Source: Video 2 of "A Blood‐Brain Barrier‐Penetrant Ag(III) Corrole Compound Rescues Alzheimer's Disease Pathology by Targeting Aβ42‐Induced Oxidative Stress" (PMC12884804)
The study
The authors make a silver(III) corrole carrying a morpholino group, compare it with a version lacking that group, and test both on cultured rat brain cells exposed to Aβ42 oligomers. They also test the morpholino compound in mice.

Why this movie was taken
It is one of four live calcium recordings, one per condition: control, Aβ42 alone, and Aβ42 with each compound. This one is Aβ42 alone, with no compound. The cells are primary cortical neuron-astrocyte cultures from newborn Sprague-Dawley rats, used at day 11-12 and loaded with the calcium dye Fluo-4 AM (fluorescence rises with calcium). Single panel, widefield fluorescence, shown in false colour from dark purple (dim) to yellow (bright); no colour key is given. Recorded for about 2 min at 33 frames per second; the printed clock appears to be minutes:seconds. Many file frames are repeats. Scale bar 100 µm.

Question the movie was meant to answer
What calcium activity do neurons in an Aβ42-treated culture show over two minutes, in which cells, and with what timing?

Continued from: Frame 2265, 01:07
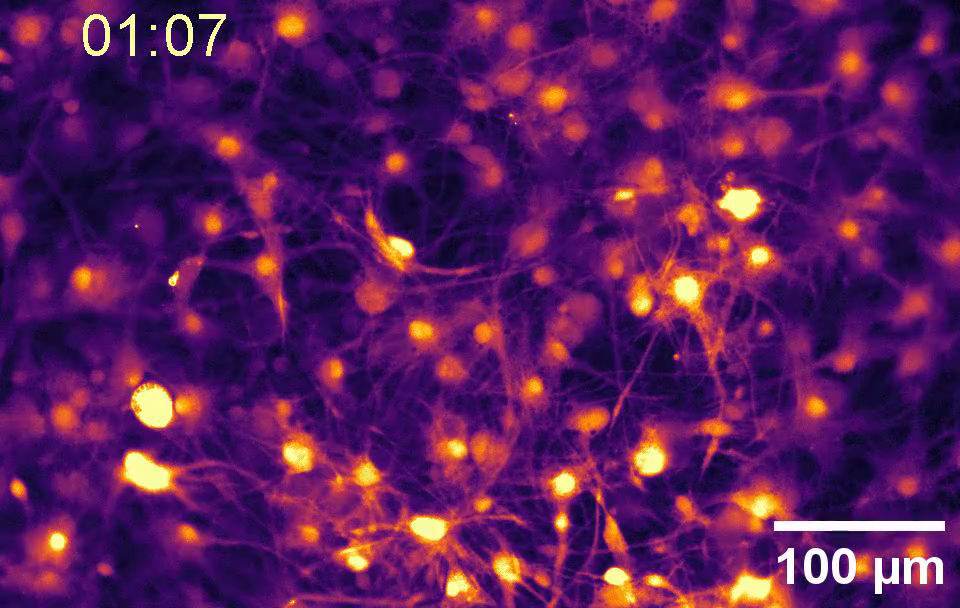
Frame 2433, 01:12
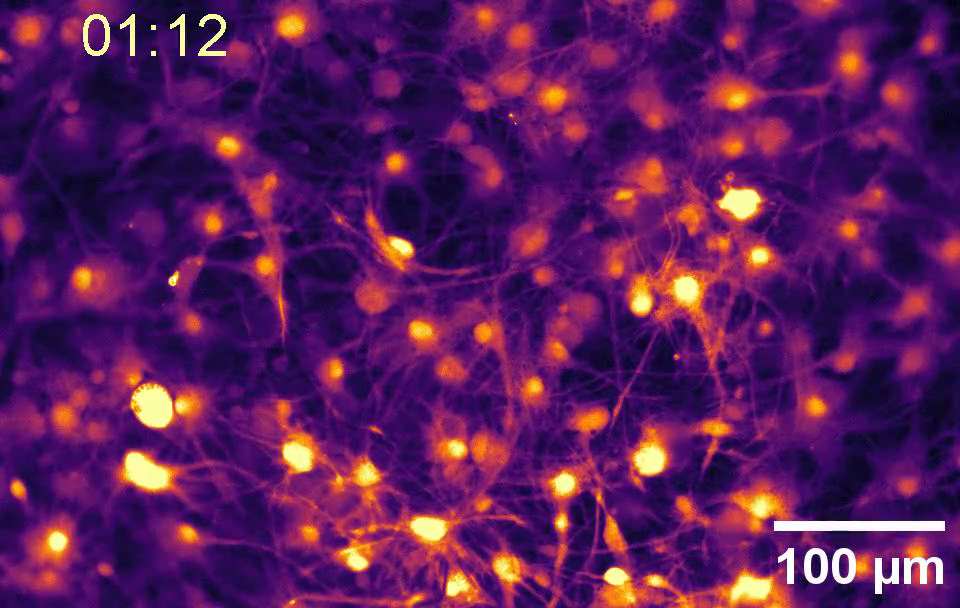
The neuronal network stays silent while slow, local calcium signals shift between individual cells. The small round pair and pyramidal-shaped neuron remain near baseline, so no fifth shared burst has begun about 19 s after the fourth.

The spindle-shaped cell and the elongated cell below the brightest compact one seem to have passed their peaks: both dim slightly, most clearly in the spindle's soma and processes. This early decline argues against irreversible overload in these two and favours a long transient, with store release tapering as pumps refill the endoplasmic reticulum. An astrocyte is still the likelier source, but a slowly clearing neuron is possible.

Meanwhile, the tapering end of a long process left of the spindle brightens gradually over several seconds while the nearby soma barely changes. That suggests a compartment-limited calcium rise, probably local store release or entry, since spikes would load the soma too. A small thin profile farther down also becomes brighter. The brightest, probably saturated, cells persist.

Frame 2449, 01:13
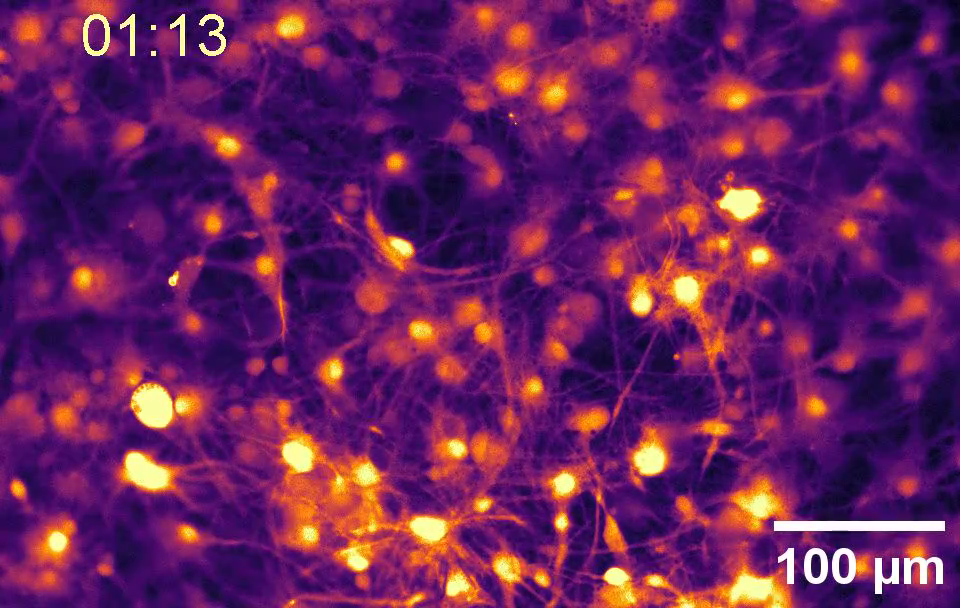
The network has ignited a fifth shared burst, about 20 s after the fourth began. Onset intervals are now roughly 18, 21, 12 and 20 s, so the circuit recovers repeatedly but keeps irregular time, probably because chance spikes must still coincide to restart recurrent excitation. The small round pair and the clumped patch brighten faintly first. Then the pair, the patch, several middle-field somata and others well over 200 µm away climb steeply within about a fifth of a second, with no travelling front, as fast synaptic recruitment predicts.

The spindle-shaped cell gives a useful contrast: its processes, which are not saturated, show no step beyond that of the surrounding neurite haze, and the bright process tip to its left holds fairly steady. Both slow signals therefore appear uncoupled from this burst's onset, which fits an astrocyte better than synaptically driven spiking, though a delayed response could still follow. Nor have these slow rises prevented the neurons from bursting. Only the onset is visible, so burst size and duration remain open.

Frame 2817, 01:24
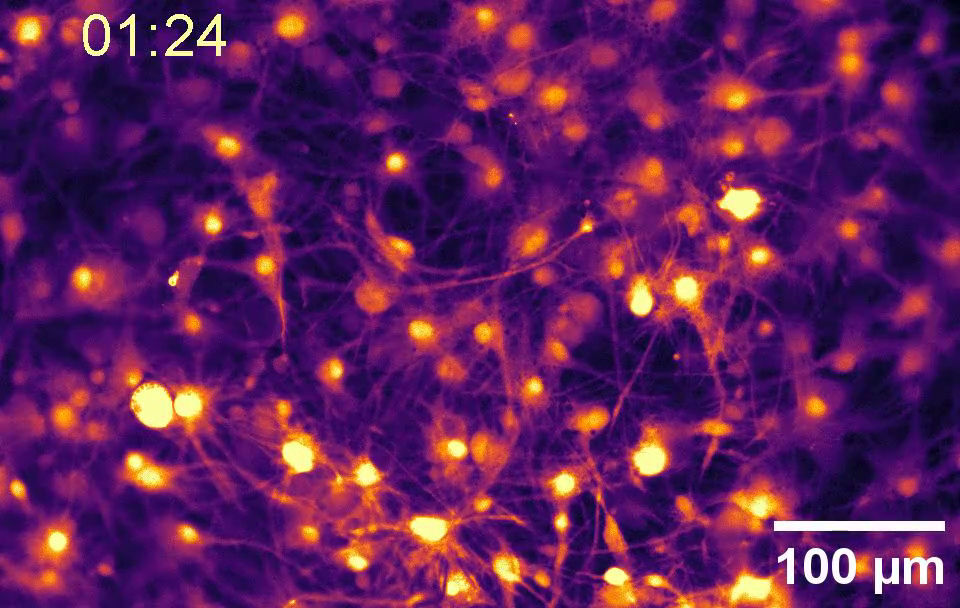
The fifth shared burst ends while slow calcium signals pass to a different set of cells. The small round pair and clumped patch peak near 75 s, fade from 77 s and approach baseline by 82-84 s, with no sixth burst evident. After the 20 s pause, recruited neurons gained more signal than in the fourth burst, as fuller synaptic recovery would predict.

The spindle-shaped cell has now lost more than half of its rise, as has the elongated one below the brightest compact cell. Their transients are reversing about 25 s after they began to climb, so irreversible overload no longer explains them. As it dims, the elongated "cell" again shows two unequal bodies, so it may be two touching cells.

Meanwhile, the cell touching the brightest compact one climbs to saturation by about 82 s, a soma in the upper corner brightens, and a long thin process right of the spindle gains signal up to its tip, where the rise is strongest. All three had begun creeping up before this burst, so the burst did not start these rises, though it could have added to them. Astrocyte calcium signals remain the likeliest reading; direct calcium entry through Aβ42 and slowly clearing neurons remain possible.

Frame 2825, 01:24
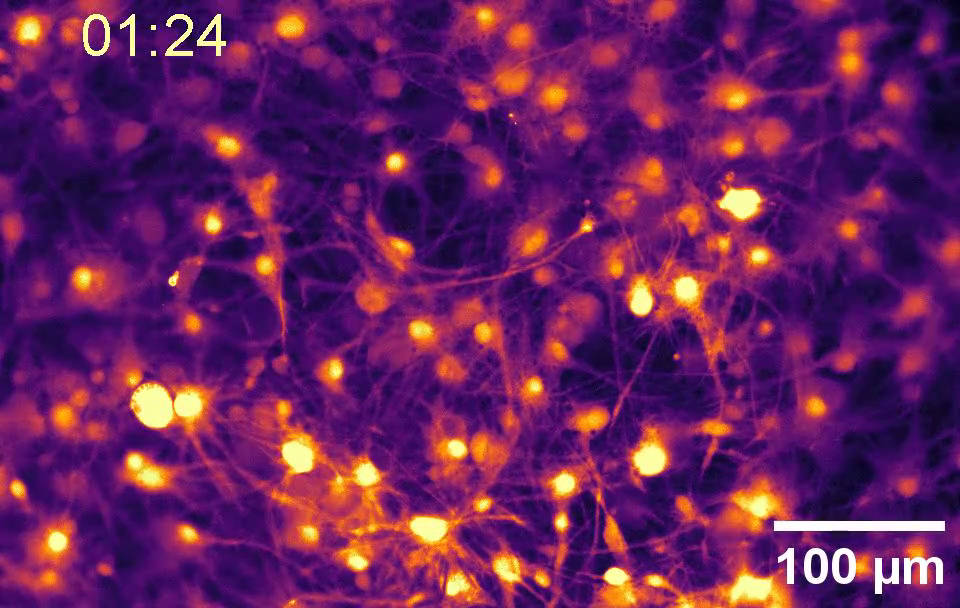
The network has ignited a sixth shared burst, only about 11 s after the fifth began and before its slowest neurons had cleared: the small round pair was close to baseline, but the pyramidal-shaped neuron and the small elongated soma were still well above theirs. Within a fraction of a second, small round cell bodies reappear, a soma in the middle of the field and another over 200 µm away brighten, and the clumped patch lights up as a diffuse glow. The lack of a travelling front again fits recurrent synaptic excitation.

Onset intervals are now roughly 18, 21, 12, 20 and 11 s. Short gaps follow long ones at the end, but five intervals cannot establish alternation. The circuit can evidently reignite while some of its cells still carry residual calcium. Whether Aβ42 promotes this needs the control.

A broad, faint profile in the middle of the field also brightens with the neurons, as it has in every burst, so an out-of-focus neuron is likelier than an astrocyte. The cell touching the brightest compact one stays high with no visible step, so its slow signal still looks separate from burst onset, although saturation could hide a small rise.

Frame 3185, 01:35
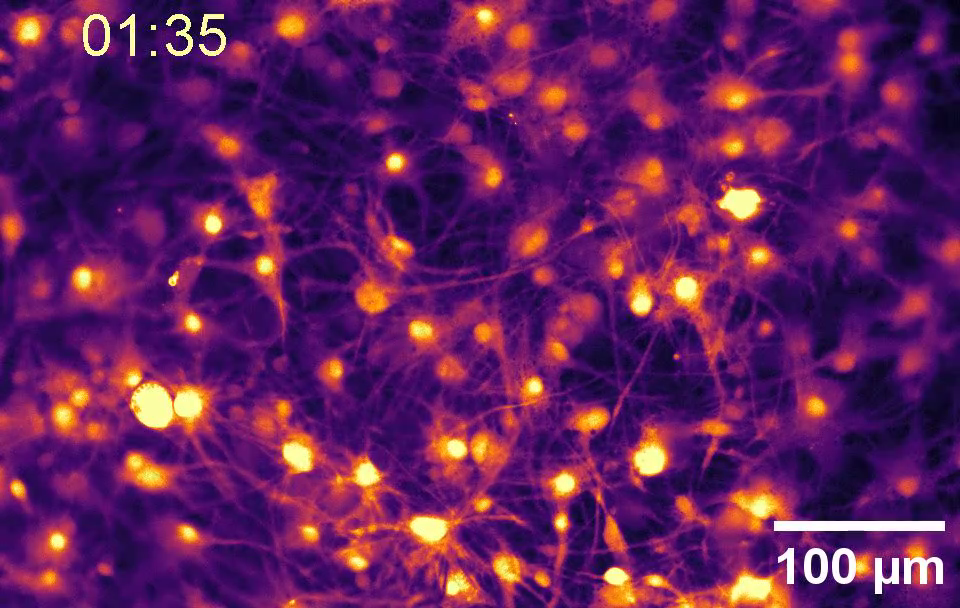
The network finishes its sixth shared burst and falls silent, while slow calcium signals keep changing hands. The small round pair and clumped patch peak near 86 s, fade by 88-90 s and are near baseline by 95 s. The pyramidal-shaped neuron just beside the pair stays bright longer, so it probably clears calcium slowly or fires longer. Recruited neurons gained about a fifth less signal than in the fifth burst, as incomplete synaptic recovery after an 11 s pause would predict, though their raised resting signal could compress the rise. No seventh burst appears.

The long process right of the spindle peaks at its tip near 87 s and then loses about half of its gain, so that slow rise is reversing too. The cell touching the brightest compact one remains saturated. A separate soma above that pair goes on climbing, more steeply from about 85 s, and small cells on the far side brighten a few seconds later.

These staggered, often reversible rises still fit astrocyte calcium signals. Bursts recur every 11-21 s, so almost any slow rise must soon follow one; following a burst is therefore weak evidence of being triggered by it.

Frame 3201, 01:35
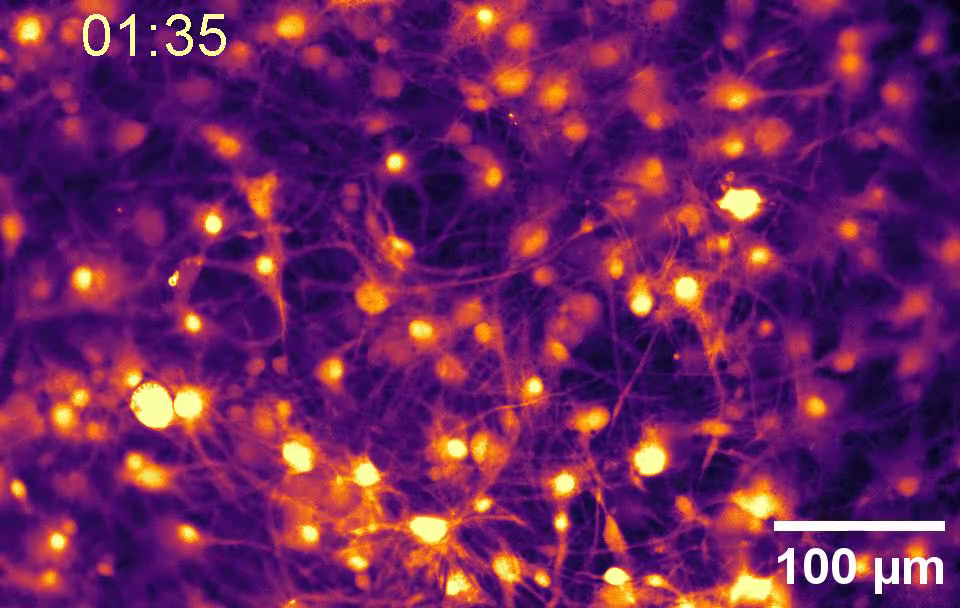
The network has ignited a seventh shared burst, about 11 s after the sixth began. Onset intervals are now roughly 18, 21, 12, 20, 11 and 11 s. Two short gaps in a row break the hinted short-long alternation, and three of the last four intervals are short. The circuit may be becoming easier to ignite, perhaps through residual depolarisation or extracellular glutamate, but chance could produce the same run, and only the control could implicate Aβ42.

The clumped patch glows and the small round pair reappears faintly first. Within about a further quarter second they climb together with middle-field somata and others over 200 µm away, again without a travelling front, as recurrent synaptic excitation predicts.

The broad, faint middle-field profile rises with the neurons, as in all six earlier bursts. That consistency favours an out-of-focus neuron, though a fast astrocyte remains possible. The cell touching the brightest compact one stays near saturation, so any burst-linked step there would be hidden.

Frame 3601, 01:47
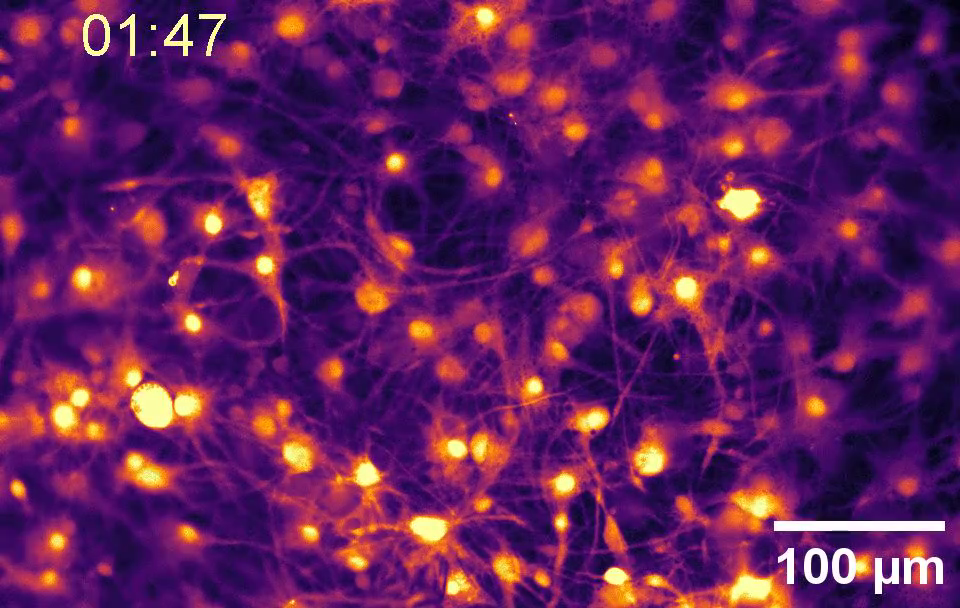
The network ends its seventh shared burst, and slow calcium signals again outlast it. The small round pair and clumped patch are bright near 98 s, dimmer by 99 s, and close to baseline by 102-103 s. Twelve seconds after onset, no eighth burst is evident, so the two 11 s gaps are not becoming progressively shorter.

Meanwhile, a long thin process beside a triangular cell in the upper left brightens from about 102 s, peaks within a few seconds and begins to dim by 107 s, while the triangular soma continues a much steadier climb. This looks like a process-led calcium rise, probably local store release or calcium entry in an astrocyte, though a neurite is possible. A round soma below it and cells left of the brightest compact one also climb gradually.

The upper-corner soma has lost about two thirds of its rise, and the halo around the cell touching the brightest compact one shrinks. That cell therefore seems to be recovering after about 30 s, weakening irreversible overload as an explanation.

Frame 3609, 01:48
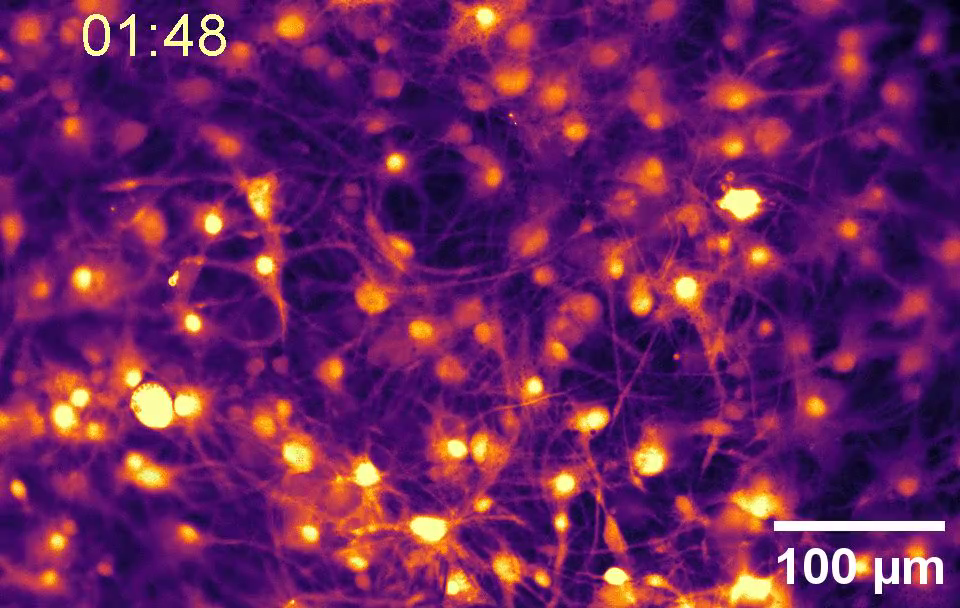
The network has ignited an eighth shared burst, about 12 s after the seventh began. The small round pair returns from near background, the clumped patch brightens around its embedded somata, and a middle-field soma and another in the upper left, over 200 µm from the patch, rise with them. Fast recurrent excitation remains the simplest explanation, drawing on much the same subset.

Four of the seven onset intervals are now about 11-12 s and three are 18-21 s, with the short ones mostly late. The circuit may have become easier to ignite, but the run is too short to exclude chance or to implicate Aβ42.

The broad, faint middle-field profile joins as it has in every burst, further favouring an out-of-focus neuron. The triangular cell and its long process show no step beyond the general haze, so their slow calcium signal again appears uncoupled from burst onset, as an astrocyte signal would allow. Only the onset is visible so far.

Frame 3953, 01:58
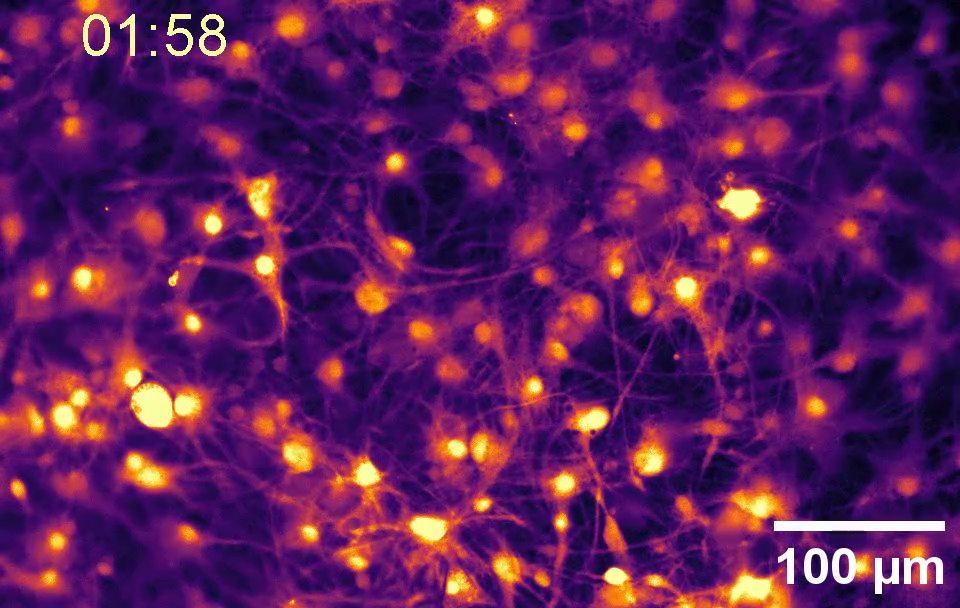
The network completes its eighth shared burst and falls silent again, with the small round pair and clumped patch brightest near 110 s, clearly dimmer by 111-113 s and close to baseline by 115 s. The pyramidal-shaped neuron fades more slowly, again suggesting prolonged firing or slower calcium clearance. No ninth burst is evident by 118 s, 10 s after onset, which is still within the usual gap.

The broad middle-field profile brightens to reveal a rounder body, then fades along with the neurons. That shared rise and decay makes an out-of-focus neuron likelier than an astrocyte.

Slow calcium signals continue independently. The long process beside the triangular cell loses well over half of its gain, the round soma below it only begins to dim, and the triangular soma stays bright, so process and soma are again partly uncoupled. A small soma near the left edge gains signal instead.

Eight bursts in about two minutes show that this Aβ42-treated circuit remains excitable and synaptically linked. Whether its rate or selective recruitment is abnormal still needs the control.

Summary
This cortical culture produced two overlapping kinds of calcium activity, mostly in different cells. In the fast kind, scattered neurons brightened together, up to several hundred micrometres apart. Most reached half their rise within about 0.2 s of one another, with no travelling front, so recurrent synaptic excitation, probably glutamatergic, best explains it. Eight shared bursts began near 2, 19.5, 40, 52.5, 73, 84, 95.5 and 108 s. Each peaked after about 2 s and faded over several more. The same 28 of 122 measured cells stood out in essentially every burst, and the order repeated: part of the small round pair and the clumped patch led slightly, while one small elongated soma always lagged.

The slow kind crept up from the first 20 s, was clear by 35 s and strongest from about 57 s. Cells or processes rose over several to tens of seconds, and many later declined. These rises were staggered and showed no step of their own at burst onsets, so astrocyte signals are likely, though slowly clearing neurons remain possible. Resting signal also climbed: nearly nine in ten measured cells are brighter between bursts at 118 s than at 0 s.

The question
Largely answered for this field: eight synchronous bursts at intervals of about 18, 21, 12, 20, 11, 11 and 12 s, recruiting a fixed subset of probable neurons. Frame 00:20 shows recruitment best, compared with 00:00. Frames 00:53 and 01:24 show later states with slow signals added, and 01:58 shows rest after the eighth burst.

The companion recordings give context. In the control field, a few cells fired alone and no more than two cells rose together, so shared bursting distinguishes this field; resting signal there fell in most cells. Neither compound-treated field showed network-wide bursts. Higher firing in young Aβ42-exposed cortical cultures has been reported (PMC10094920). One field per condition, differing in cell density and focus, cannot establish that Aβ42 is the cause. The movie also cannot confirm cell type, count spikes, or measure saturated cells.

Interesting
1. Bursts after 11-12 s pauses were about 15-30% smaller than those after 18-21 s pauses, and the fifth partly recovered after its long pause. Incomplete synaptic recovery would explain this. Confidence is moderate, because resting signal rose too and the display scale is unknown. Test with paired stimulation at set intervals and a ratiometric dye.

2. Resting signal rose about three times more on one side of the field than on the other, and not preferentially in bursting cells. That argues against a simple exposure change or burst-driven loading. Local calcium load or light damage could contribute. I am confident of the rise, unsure of its cause. Test with lower light and longer matched controls.

3. The saturated area of the brightest compact cell doubled by 40 s and reached about 2.5 times its starting size, nearly filling an outline with a beaded rim. Membrane blebbing or failing calcium control is possible; saturation exaggerates the spread. Confidence is high for the change, low for injury. Test with propidium iodide, annexin V and shorter exposures.

4. Slow rises sometimes lead in a process, as beside the triangular cell near 102 s. Store release in astrocytes could do this, but Aβ oligomers also let external calcium into cultured astrocytes (PMC4995397). Confidence is moderate. Test with astrocyte-targeted GCaMP, tetrodotoxin, mGluR5 or IP3-receptor block, and calcium-free medium.

